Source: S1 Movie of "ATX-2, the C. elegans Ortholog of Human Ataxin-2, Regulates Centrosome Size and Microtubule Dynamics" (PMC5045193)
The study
The authors deplete or mutate ATX-2, the worm ortholog of human Ataxin-2, and examine centrosomes, microtubules and cell division in early C. elegans embryos, using live confocal imaging, immunostaining and genetics.

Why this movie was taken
It compares the first cell cycles of a control and an ATX-2-depleted embryo. Left panel: L4440, the empty-vector feeding RNAi control. Right panel: atx-2(RNAi). Both embryos express GFP-α-Tubulin (microtubules, green), mCherry-γ-Tubulin (centrosomes) and mCherry-H2B (histone, marking DNA); both mCherry markers share one channel, which appears magenta, with overlap with green looking pale or white. One frame per minute, 42 frames; the printed clock (min:s) runs from -08:00 to +33:00, with 0 at first metaphase in each embryo. Played at 5 frames per second. Scale bar 5 µm. The paper does not say whether these frames are single planes or projections.

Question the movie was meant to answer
How do microtubules, centrosomes and DNA behave during the early cell cycles of an atx-2(RNAi) embryo compared with a control embryo?

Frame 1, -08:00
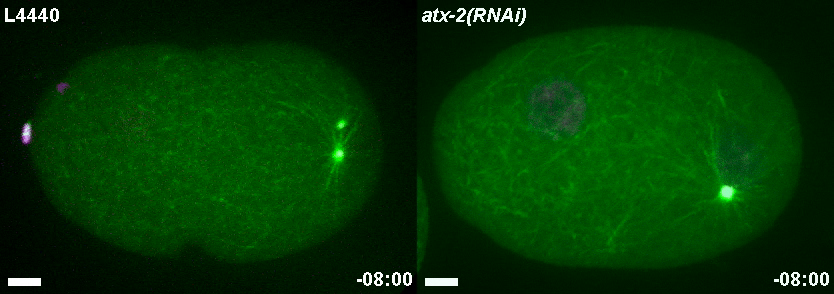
Each panel holds a one-cell C. elegans embryo shortly before its first mitosis. The egg contributes one pronucleus, and the sperm brings the other along with the centrioles, which recruit maternal γ-tubulin to build two centrosomes. Normally these separate around the sperm pronucleus, their microtubules help bring the pronuclei together, and they then become the poles of a bipolar spindle. ATX-2 is an RNA-binding protein, so its loss could alter these steps through the proteins made from its target RNAs; the movie tests whether centrosomes, microtubules and division change.

Both embryos are still in interphase or prophase, before pronuclear meeting. The control's cortex is contracting into a pseudocleavage furrow, a transient sign of polarization. Two small asters sit close together at the posterior, so its centrosomes have begun to separate, and polar bodies at the anterior mark completed meiosis. In the atx-2(RNAi) embryo, histone marks one pronucleus toward the anterior, probably maternal, and another at the posterior beside a single large focus rich in tubulin and γ-tubulin. The second centrosome may be unseparated, missing or out of focus; one frame cannot decide. Long microtubules also cross this cytoplasm more conspicuously than in the control, although display settings may contribute.

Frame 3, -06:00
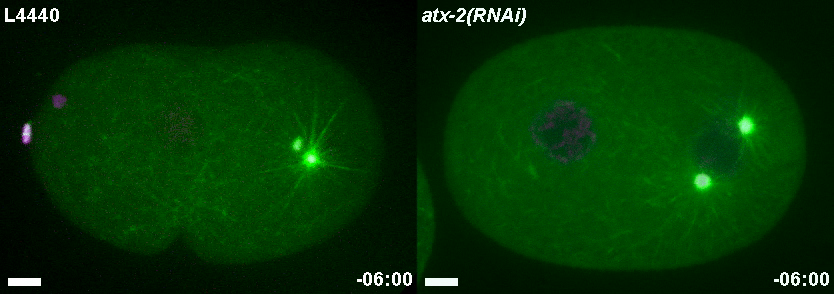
The atx-2(RNAi) embryo has two centrosomes, already separated around the sperm pronucleus. The second appears within a minute as a full-sized focus across the pronucleus from the first, so it was probably out of focus earlier rather than missing or unseparated. Both foci now look paler, consistent with γ-tubulin building up on them as they mature, and each nucleates an aster. The long cytoplasmic microtubules become less conspicuous, perhaps because the centrosomes increasingly dominate nucleation, though a focal shift could contribute. Histone in the maternal pronucleus resolves into patches, suggesting chromosome condensation in prophase, yet this pronucleus has barely moved.

In the control, pronuclear migration is under way. The faint maternal pronucleus advances several micrometres posteriorly while the centrosome pair moves anteriorly and its main aster extends longer microtubules. In other work, dynein pulls the maternal pronucleus along such microtubules. Cortical contraction also deepens the control's pseudocleavage furrow; the depleted embryo shows none here.

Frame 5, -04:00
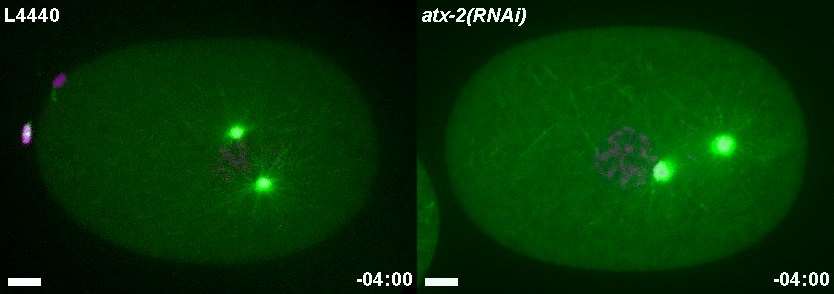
The maternal and sperm pronuclei come together in both embryos, so ATX-2 depletion has not blocked pronuclear migration. The control's maternal pronucleus travels more than 10 µm in the first minute and reaches the centrosomes. These then move apart and anteriorly, flanking the condensing chromatin, which suggests that centration has begun. Its pseudocleavage furrow relaxes, as expected after this transient contraction.

In the atx-2(RNAi) embryo, the maternal pronucleus covers a similar distance, so its earlier stillness was a late start rather than failed transport. It stops against the anterior centrosome and then stays put. That centrosome sits between the two pronuclei while the other lies posterior, nearly along the long axis, whereas the control pair is more transverse. Histone resolves into thicker threads, showing advancing condensation. Both γ-tubulin foci are wider than the control's at half their own maximum, about 2.1–2.4 against 1.5 µm, so brightness alone does not explain the difference; stronger maturation probably does, though focus may contribute. The sperm pronucleus loses its tubulin-poor outline, through envelope permeabilization or a focal shift.

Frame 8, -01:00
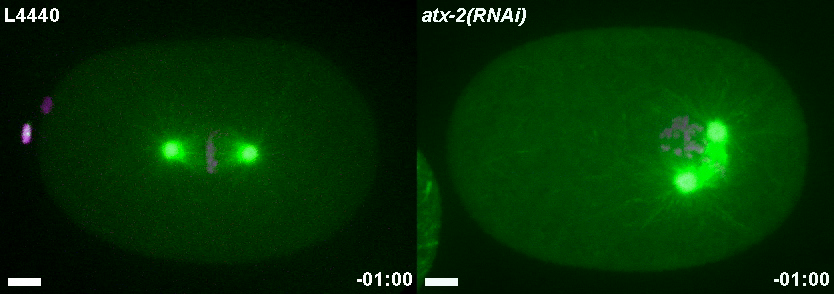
The control finishes centration and rotation before building its spindle, whereas the atx-2(RNAi) embryo builds one at the posterior, beside the meeting site. In the control, the centrosomes turn onto the long axis by -02:00, probably through dynein pulling on astral microtubules. Within another minute its chromosomes go from scattered threads to a tight plate near mid-embryo, consistent with kinetochore capture and congression.

In the depleted embryo, dense microtubules link the two centrosomes from -03:00, around a few small histone spots that are probably paternal chromosomes, supporting permeabilization of the sperm pronucleus between them. The maternal chromosomes stay outside this array, on its anterior side. Between -02:00 and -01:00 they shift posteriorly as the array swings away from the long axis to a mostly transverse orientation. They remain clumped beside a bowed spindle; its poles are about 9 µm apart, against nearly 12 µm in the control. Centrosomes can therefore nucleate spindle microtubules without normal ATX-2 levels, while positioning and spindle length are abnormal. Unbalanced cortical pulling or incomplete maternal chromosome capture could contribute.

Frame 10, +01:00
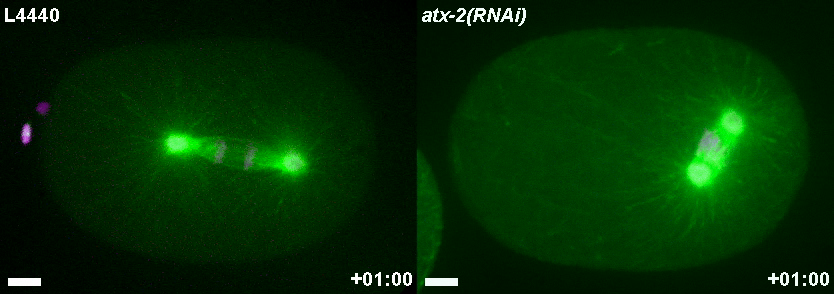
The control enters anaphase and separates its sister chromatids, whereas the atx-2(RNAi) embryo is still gathering its chromosomes into the spindle. In the control, the plate at 00:00 becomes two sets about 4.5 µm apart by +01:00. Each set stays nearly as far from its pole as before while the poles move from about 14 to 18 µm apart, so spindle elongation accounts for most of the separation. The spindle also shifts posteriorly before anaphase, then tilts, consistent with stronger posterior cortical pulling on astral microtubules, as known from other work.

In the depleted embryo, the chromosomes still bulge from the spindle's anterior side at 00:00, then compact between the poles by +01:00. Their earlier exclusion was therefore temporary, probably ended by kinetochore capture. Two sets are not resolved, and the poles remain about 9 µm apart, oblique and far posterior. Prominent asters argue against a general nucleation failure; a checkpoint delay or weak, unbalanced pulling could explain the lack of elongation.

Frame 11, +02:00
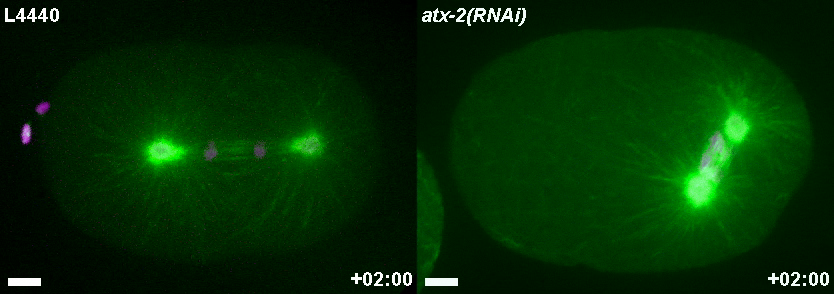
The control is in mid to late anaphase, and its spindle is still elongating fast. Its poles move from about 18 to 23 µm apart and its chromatid sets from about 4.5 to 7.5 µm, while each set stays at least as far from its pole. Pole separation therefore still does the work, probably driven by cortical dynein pulling on astral microtubules. Microtubule bundles remain between the sets, forming the central spindle that helps direct cytokinesis. The spindle's tilt has also levelled out, and the sets look more compact.

The atx-2(RNAi) spindle now begins to lengthen, with its poles going from about 9 to 11 µm apart, so it is not locked at one length. It stays oblique and far posterior. Its chromatin stretches along the spindle rather than forming two clear sets, which could reflect early anaphase with lagging or bridged chromosomes, or a plate viewed at an angle. The nearby posterior cortex appears to flatten, perhaps an early contractile response to the misplaced spindle.

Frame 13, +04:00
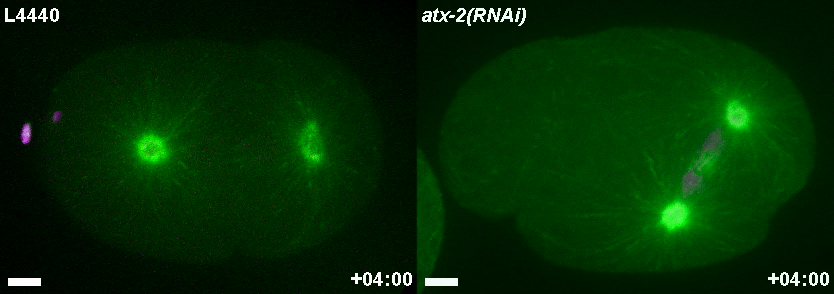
The control is finishing anaphase and entering mitotic exit. Its poles gain only about 2 µm, reaching about 25 µm apart, and the cleanly separated chromatid sets fade, through decondensation or focus loss. The posterior centrosome flattens across the axis while the anterior one opens into a ring, as known when cortical pulling stretches weakening pericentriolar material. Shallow furrows flank the midzone; their unlabelled membranes do not show how far they have ingressed.

The atx-2(RNAi) embryo now performs anaphase, roughly two minutes late, but does not separate its chromatin cleanly. Its poles move from about 11 to 16, then 18 µm apart, and two main histone sets reach nearly 7 µm apart, so elongation works despite the oblique posterior spindle. Histone strands still join the sets at +03:00 and +04:00 among the central-spindle microtubules, which fits lagging or bridged chromosomes, also reported in an atx-2 mutant (PMC12426773). Late, faulty attachment of the maternal chromosomes is a possible cause.

The posterior flattening becomes an indentation facing the spindle midplane. A deeper one forms far from the spindle and shifts anteriorly. Midzone and aster signals, normally coincident, may be specifying separate contractile sites; misregulated cortical contractility is an alternative.

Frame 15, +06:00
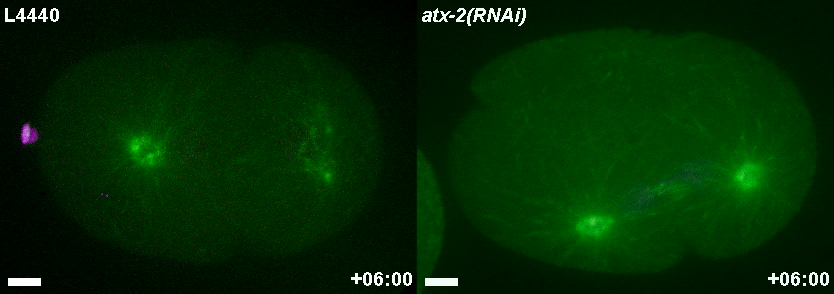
The control is disassembling its mitotic centrosomes, led by the posterior one. This breaks into foci spread over about 11 µm across the axis, while the anterior ring becomes patchy. That asymmetry fits stronger posterior cortical pulling on weakening pericentriolar material, as known from other work (PMC5829501). Its open furrow stays shallow.

The atx-2(RNAi) embryo is reaching telophase with its chromatin still bridged. Its poles move from about 18 to 24 µm apart, but its chromatid sets only from about 7 to 8 µm, so the asters are largely pulling away from the chromatin, which spreads and fades as if decondensing. A thinning histone strand keeps joining the sets, which may hold them back. Its centrosomes dim and one flattens, without fragmenting.

Its spindle and both cortical indentations turn about 40–50° in the same direction. The cortex and contents are therefore probably rotating together inside the eggshell, which may also explain the deeper indentation's earlier anterior shift. The posterior furrow, now a notch, keeps facing the spindle midplane, consistent with midzone signalling; the deeper one reaches the anterior end, still far from it. A third, shallow indentation appears on the side opposite the furrow. None divides the cell.

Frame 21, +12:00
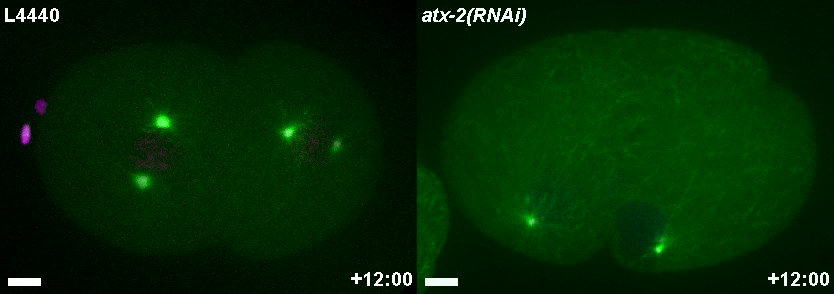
The control resets for its second division while the atx-2(RNAi) embryo exits mitosis with chromatin still between its new nuclei. In the control, each daughter nucleus reforms with its own centrosome pair, the anterior pair resolving first. By +12:00 the pairs span about 10 µm anteriorly and 7 µm posteriorly, flanking their nuclei. They brighten again as they mature, and patchy anterior histone suggests prophase condensation, with AB ahead of P1, as is normal. The new membranes are unlabelled, so cytokinesis is inferred.

In the depleted embryo, the chromatin bridge shrinks to a small histone body between two tubulin-excluding nuclei. Midzone microtubules compact into one focus beside it at +08:00, then fade. The facing furrow opens to about 4 µm by +09:00 to +10:00, then becomes shallower by +12:00. Unlabelled membrane could reach deeper, so ingression is uncertain, but chromatin in its path or an early loss of midzone signal could hinder closure. The posterior centrosome resolves into two foci that remain adjacent, suggesting delayed separation, and long cytoplasmic microtubules return.

The anterior indentation fades by about +08:00, while the separate one on the opposite side moves posteriorly. It, the furrow and the spindle axis all turn the same way, by about 55°, 35° and 30°, so shared rotation, probably with some added cortical flow, could explain the motion.

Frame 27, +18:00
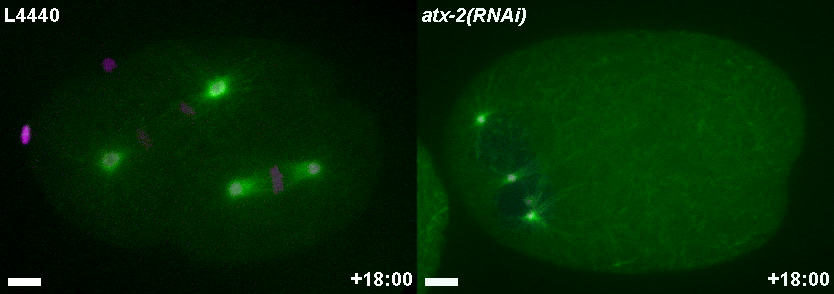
The control's two cells divide in sequence, while the atx-2(RNAi) embryo becomes binucleate as its furrow regresses. AB enters anaphase by +17:00, and its chromatid sets move from about 6 to 8 µm apart as its poles reach nearly 20 µm. Its initially transverse spindle skews, probably constrained by the eggshell. P1 still has a single plate on a spindle along the long axis, lengthening from 9 to 12 µm, as expected of the later cell.

In the depleted embryo, the furrow between the nuclei disappears by about +14:00 and they draw together, confirming failed cytokinesis. The small histone body between them is last distinct at +13:00, beside the anterior nucleus, which may incorporate it. One nucleus gains a centrosome on each side by +14:00; the other's pair stays close together. One centrosome now lies between the nuclei, with microtubules toward both, risking a shared multipolar spindle. Dark nuclear areas persist, so mitosis lags.

The nuclei and the fading distant indentation move around the embryo in the same direction, by roughly 55° and 35°. Rotation of the cell inside the eggshell probably explains most of this, with the nuclei moving somewhat farther than the cortex.

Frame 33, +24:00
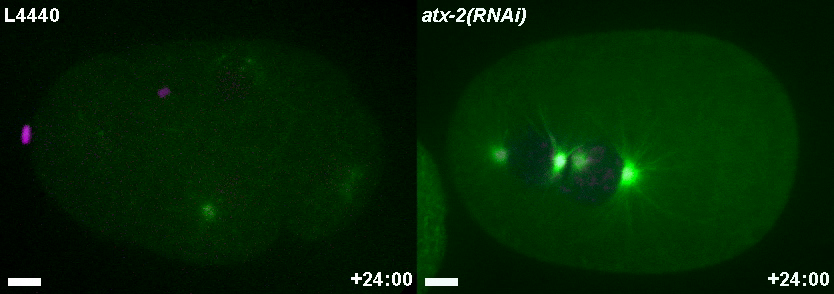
The atx-2(RNAi) embryo enters a second mitosis with four centrosomes in one cytoplasm, while the control completes its second round of divisions. In the depleted embryo, the late pair finally separates: its dimmer centrosome migrates across the nucleus by about +20:00. Each nucleus is now flanked by two centrosomes, but two sit side by side between the nuclei, so multipolar interactions remain possible. The γ-tubulin foci enlarge and asters brighten as long cytoplasmic microtubules fade, again consistent with centrosomes dominating nucleation. Histone patches by +24:00 suggest prophase condensation.

After +22:00 the whole nuclear chain swings about 70° onto the long axis and its leading pole moves roughly 15 µm inward. Dynein pulling on the growing asters could explain this, though cytoplasmic rotation remains possible.

In the control, P1 enters anaphase by +19:00, about two minutes after AB. Its poles reach about 20 µm apart, then its posterior centrosome flattens first, repeating the asymmetry seen in the first division. AB's centrosomes fragment and a daughter nucleus reforms.

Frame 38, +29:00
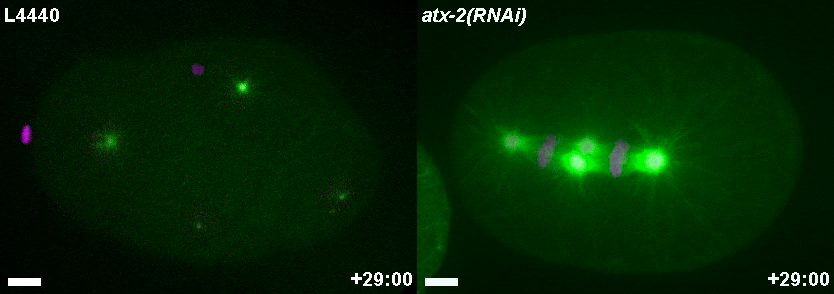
The atx-2(RNAi) embryo builds two bipolar spindles end to end in one cytoplasm, reaching a metaphase-like state. The nuclei stop excluding tubulin together between +25:00 and +26:00, consistent with envelope permeabilization, and their chromosomes form two plates by +28:00. This synchrony fits shared cytoplasmic cell-cycle regulators, whereas control AB and P1 divided about two minutes apart. Metaphase comes roughly 28 minutes after the first, against about 16 to 18 in the control, so this cycle is markedly slow.

The two inner centrosomes stay about 3 µm apart and turn side by side, probably acting as a common middle pole. The feared multipolar interaction has therefore not disrupted alignment, though microtubule sharing cannot be excluded. The outer poles draw in from about 21 to 16 µm apart as the nuclear barriers disappear, then separate to about 22 µm as plates form, consistent with spindle assembly pushing them apart.

In the control's inferred four cells, centrosomes brighten, more strongly in the AB daughters, suggesting they again lead the next cycle.

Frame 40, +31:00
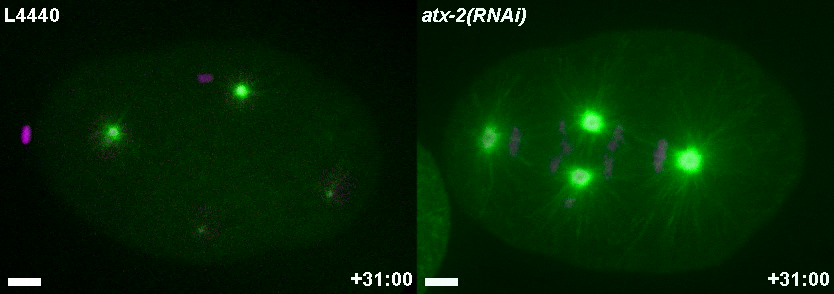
The atx-2(RNAi) embryo enters anaphase in both spindles within the same minute, as expected when shared cytoplasm lets the anaphase trigger act everywhere at once. Each plate splits into sets about 4.5 µm apart by +30:00 and 7 µm by +31:00. The outer sets follow their poles, which move from about 21 to 30 µm apart, shortening the pole-to-chromatin distance by only about 1 µm. Dense spindle microtubules thin out while astral microtubules extend toward the cortex, where dynein probably pulls.

The two inner centrosomes move apart transversely, from about 3 to 8.5 µm, so the common middle pole comes apart. The outer chromatid sets stay compact, but the inner sets stretch and break into patches. A separate histone patch also appears beyond one inner centrosome. Chromosomes captured by both inner poles could be pulled this way, so the multipolar conflict may emerge only in anaphase; chromatin entering focus could also explain the isolated patch.

In the control, centrosomes and asters strengthen, still most in the AB daughters, consistent with mitotic maturation.

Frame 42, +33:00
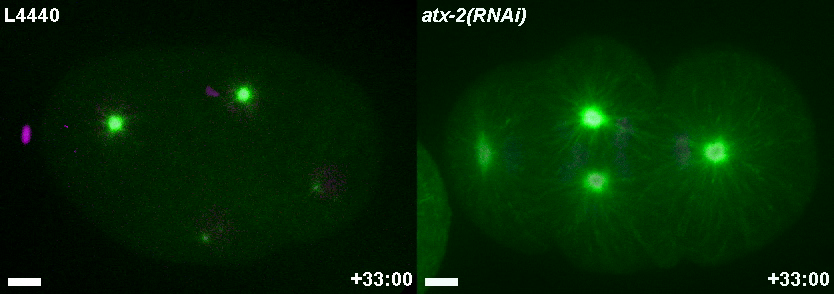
The atx-2(RNAi) embryo finishes anaphase in both spindles and begins furrowing between their chromatid sets. A one-sided cleft deepens from a slight dent at +32:00 to several micrometres by +33:00, facing the larger spindle's midplane; shallower indentations near both midplanes start to outline three lobes. Cortical contractility therefore still responds to spindle or aster position. Completion would probably leave the middle compartment with both inner centrosomes and two chromatid sets, but the movie ends here, and an earlier furrow regressed.

The outer poles move from about 30 to 35 µm apart and the sets from about 7 to 9–10 µm, while the outer pole-to-chromatin distances barely change, so elongation still does most of the work. The outer centrosome of the smaller spindle flattens, consistent with uneven cortical pulling on weakening pericentriolar material. All sets blur and fade, as in decondensation. The isolated histone patch stays beyond the inner centrosome at +32:00 and is still just detectable at +33:00, fading like the other chromatin, so it is more than a one-frame flicker. Together with the broken inner sets, it suggests that the paired inner poles pull some chromosomes astray.

The control's AB-daughter centrosomes brighten further while P1's remain weak, maintaining the normal asynchrony.

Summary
Sperm-derived centrosomes mature with γ-tubulin, organise microtubules that bring the pronuclei together, and form spindle poles whose position and midzone guide cytokinesis. In the control, pronuclei meet by about -04:00, and the spindle centres and lies along the long axis by -02:00. Anaphase begins by +01:00, with cleanly separated chromatid sets, and separate daughter nuclei and centrosome pairs follow. AB enters its second anaphase by +17:00, P1 by +19:00, and an inferred four-cell stage follows.

In the atx-2(RNAi) embryo, the pronuclei also meet, but a short, oblique spindle assembles far posterior, initially excluding the maternal chromosomes. Anaphase comes about two minutes late (+02:00 to +04:00) and leaves a histone bridge between the two sets, then a small histone body between the nuclei until +13:00. The open furrow stops deepening near +10:00 and is gone by about +14:00, leaving two nuclei in one cytoplasm. The duplicated centrosomes give four poles by +24:00, two bipolar spindles by +28:00 and simultaneous anaphase by +30:00, when the inner poles come apart and chromatin scatters. New furrows outline three lobes at +33:00, when the movie ends.

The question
The movie answers partly. Without normal ATX-2 levels, centrosomes still duplicate, separate and nucleate microtubules, and chromosomes align late and segregate imperfectly. What changes is spindle position, length and timing (-01:00 to +04:00), clean chromosome separation (+03:00 to +13:00, +31:00 to +33:00), completion of cytokinesis (+06:00 to +14:00), and consequently centrosome and nuclear number per cell (+24:00 to +33:00). The γ-tubulin foci are about 1.3 to 1.6 times as wide at half-maximum as the control's from -06:00 to 00:00; focus could contribute, but brightness alone does not explain it. Long cytoplasmic microtubules are more conspicuous (-08:00, +12:00), but their growth is not measured. No polar body is in view beside the depleted embryo, so retained maternal DNA cannot be excluded. One embryo per condition cannot show how typical this is, and the movie cannot separate direct effects of ATX-2 on centrosomes or microtubules from effects through other proteins. An atx-2 mutant studied elsewhere shows transverse posterior spindles, lagging chromosomes and failed cytokinesis too (PMC12426773).

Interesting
A chromatin bridge lies across the division plane while the furrow opens and then regresses. It may obstruct cytokinesis, or both may follow from the poorly organised spindle. Confidence is high for the bridge and low for the cause; a membrane marker, and comparison of depleted embryos with and without bridges, would test it.

Long cytoplasmic microtubules fade as centrosomes mature and return after mitosis in the atx-2(RNAi) embryo. Centrosomes may compete with other nucleation sites for tubulin or γ-tubulin. Confidence is moderate for the cycle and low for the cause; EB protein tracking and γ-tubulin measurements under matched imaging would test it.

At least two indentations far from the spindle move around the embryo in the same direction as the furrow, spindle and nuclei. Rotation of the cell inside the eggshell probably explains most of this, with some cortical flow. Rotational cortical flow is known in compressed embryos (PMC6803361). Confidence is moderate; imaging myosin and cortical landmarks in 3D would separate flow from rotation.

The two nuclei enter mitosis and anaphase together, but about 28 minutes separate successive metaphases, against 16 to 18 in the control. Shared cytoplasm explains the synchrony; slower synthesis of cell-cycle regulators or checkpoint activity could explain the delay. Comparing embryos made binucleate by another cytokinesis block, and removing checkpoint genes, would separate these causes.

